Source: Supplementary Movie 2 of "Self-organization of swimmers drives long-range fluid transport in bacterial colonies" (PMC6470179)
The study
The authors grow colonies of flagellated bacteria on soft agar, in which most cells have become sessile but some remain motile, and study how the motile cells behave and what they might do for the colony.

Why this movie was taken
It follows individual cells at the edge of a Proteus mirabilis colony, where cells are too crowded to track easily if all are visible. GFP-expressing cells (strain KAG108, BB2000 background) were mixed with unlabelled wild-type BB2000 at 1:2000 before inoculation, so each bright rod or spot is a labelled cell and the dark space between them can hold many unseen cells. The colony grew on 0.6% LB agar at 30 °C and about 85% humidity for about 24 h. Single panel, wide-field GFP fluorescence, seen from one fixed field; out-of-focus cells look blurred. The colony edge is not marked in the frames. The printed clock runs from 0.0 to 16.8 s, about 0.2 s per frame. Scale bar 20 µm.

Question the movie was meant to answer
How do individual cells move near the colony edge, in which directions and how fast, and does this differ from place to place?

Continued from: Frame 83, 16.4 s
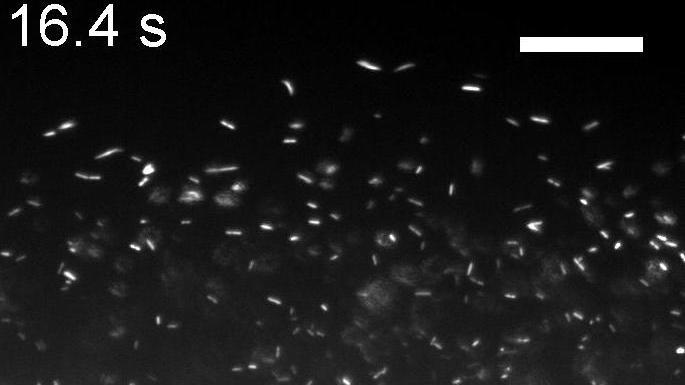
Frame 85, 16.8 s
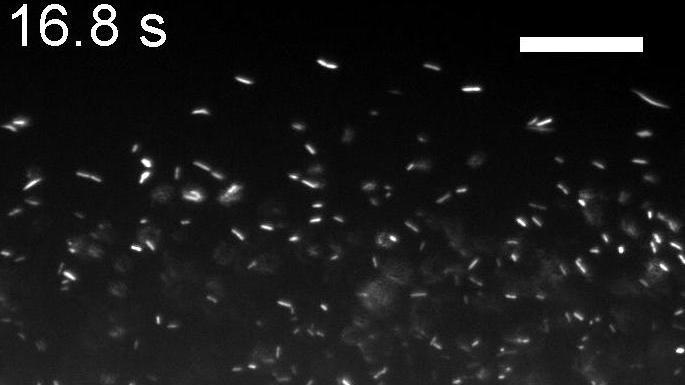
The crosswise stall turns out to be part of a reversal. The second upstream *Proteus* rod, if linked correctly, now leaves downstream, rising from about 16 to 20 µm/s. Probably its flagella re-bundled after the pivot, though this movie shows no flagella. The two rods that had slipped past each other separate, one downstream at about 22 then 11 µm/s, the other upstream at 10–12 µm/s, while a nearby outer rod stays fixed.

On the right, an upstream rod at about 8 µm/s and a downstream one accelerating to about 28 µm/s converge on a nearly stationary third. At left, a rod runs downstream and inward at just over 30 µm/s past a neighbour that does not move.

Deeper cells mostly stay put; one slides about 2 µm. To the end, then, fast swimming is concentrated at the rim while most of the interior remains sessile. Over the movie the crowded inner rim has kept a clear bias toward the original direction, whereas the outer film now carries swimmers about equally both ways.

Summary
Flagellated *Proteus mirabilis* cells swim in what is probably a thin fluid film at the colony rim, beside a crowded, mostly sessile interior. From 0.8 s, rim rods ran along the edge with the interior on their left, many at 20–60 µm/s, while most deeper cells wobbled or held position. From 1.6 s, swimmers spread into the outer film, curving along its limit, pausing, pivoting and restarting. Isolated cells already moved upstream at 1.6–3.4 s, and from 6.8 s several did so together. That countercurrent loosened at 8.6 s, but upstream swimming continued to the end, chiefly in the outer film. The crowded inner rim kept its original bias throughout.

Hazy swimmers crossed stationary cells at 4.2 and 9.2–10.0 s, so motion also occurs at other depths. Opposite tracks within a few micrometres favour individual propulsion, although flow probably adds to it. Some deep cells, such as the persistent haze below the middle rim, stayed in place at 0.0, 4.2, 8.6, 11.8 and 16.8 s.

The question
The movie answers much of this. Fast, sustained runs lie at the rim and in the outer film. More than about 30 µm inside the film's limit, only about one track in ten moved over 4 µm, although a few cells made runs of roughly 7–11 µm (as early as 0–1.6 s). Rim speeds range from near zero to about 60 µm/s, with possible peaks near 70 µm/s (16.4 s), but the fastest depend on linking rods across 0.2 s gaps. Almost all runs follow the edge.

Direction also differs with place. About 10–22 µm inside the limit, runs with the interior on the left outnumbered opposite ones by roughly 80 to 24. In the outermost 10 µm the excess was only 34 to 21, and the directions were balanced by the last two seconds. These counts miss some of the fastest cells. The inner rim is therefore a biased stream, while the outer film is mixed rather than a clean opposing lane. In another *P. mirabilis* colony of this study, imaged by phase contrast, the outermost 8 µm or so did flow with the interior on the right, at about 33 µm/s, with weak opposite motion deeper in. Sparse labelling or a different colony state could explain the difference. This movie alone cannot separate swimming from flow; in the study's bead movie, passive particles were carried along a colony rim with the interior on their left, their front advancing at about 16 µm/s, so real flow exists there.

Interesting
First, neighbours swim oppositely along the rim (8.6, 9.2 s), mostly in the outer film. In *E. coli*, swimmers near solid and air–liquid surfaces curve in opposite senses (PMC5822344), so depth might set direction here. The opposite tracks are clear; the explanation is a guess. Tracking in three dimensions, with tracer beads in the same field to measure flow, would test it.

Second, some rods pivot and then leave in a new direction, including an apparent reversal at 16.4–16.8 s. Jammed *E. coli* escape by re-forming the flagellar bundle at the other end of the cell (PMC7326100), which may also happen here; release from the agar is another possibility. I am moderately sure of the turns, less of cell identity. Faster imaging with labelled flagella would distinguish these causes.

Third, swimmers respect a steady outer limit. It lies about 9 µm beyond the labelled front at 0.0 s; cells came within about 2 µm of it by 2.4 s, reached it by about 7 s, and had gone no farther at 16.8 s. The film was therefore probably already present and not visibly extended in this time, though it is itself invisible. Imaging a fluid dye, with and without functioning motors, would show what holds its edge and whether swimmers maintain it.

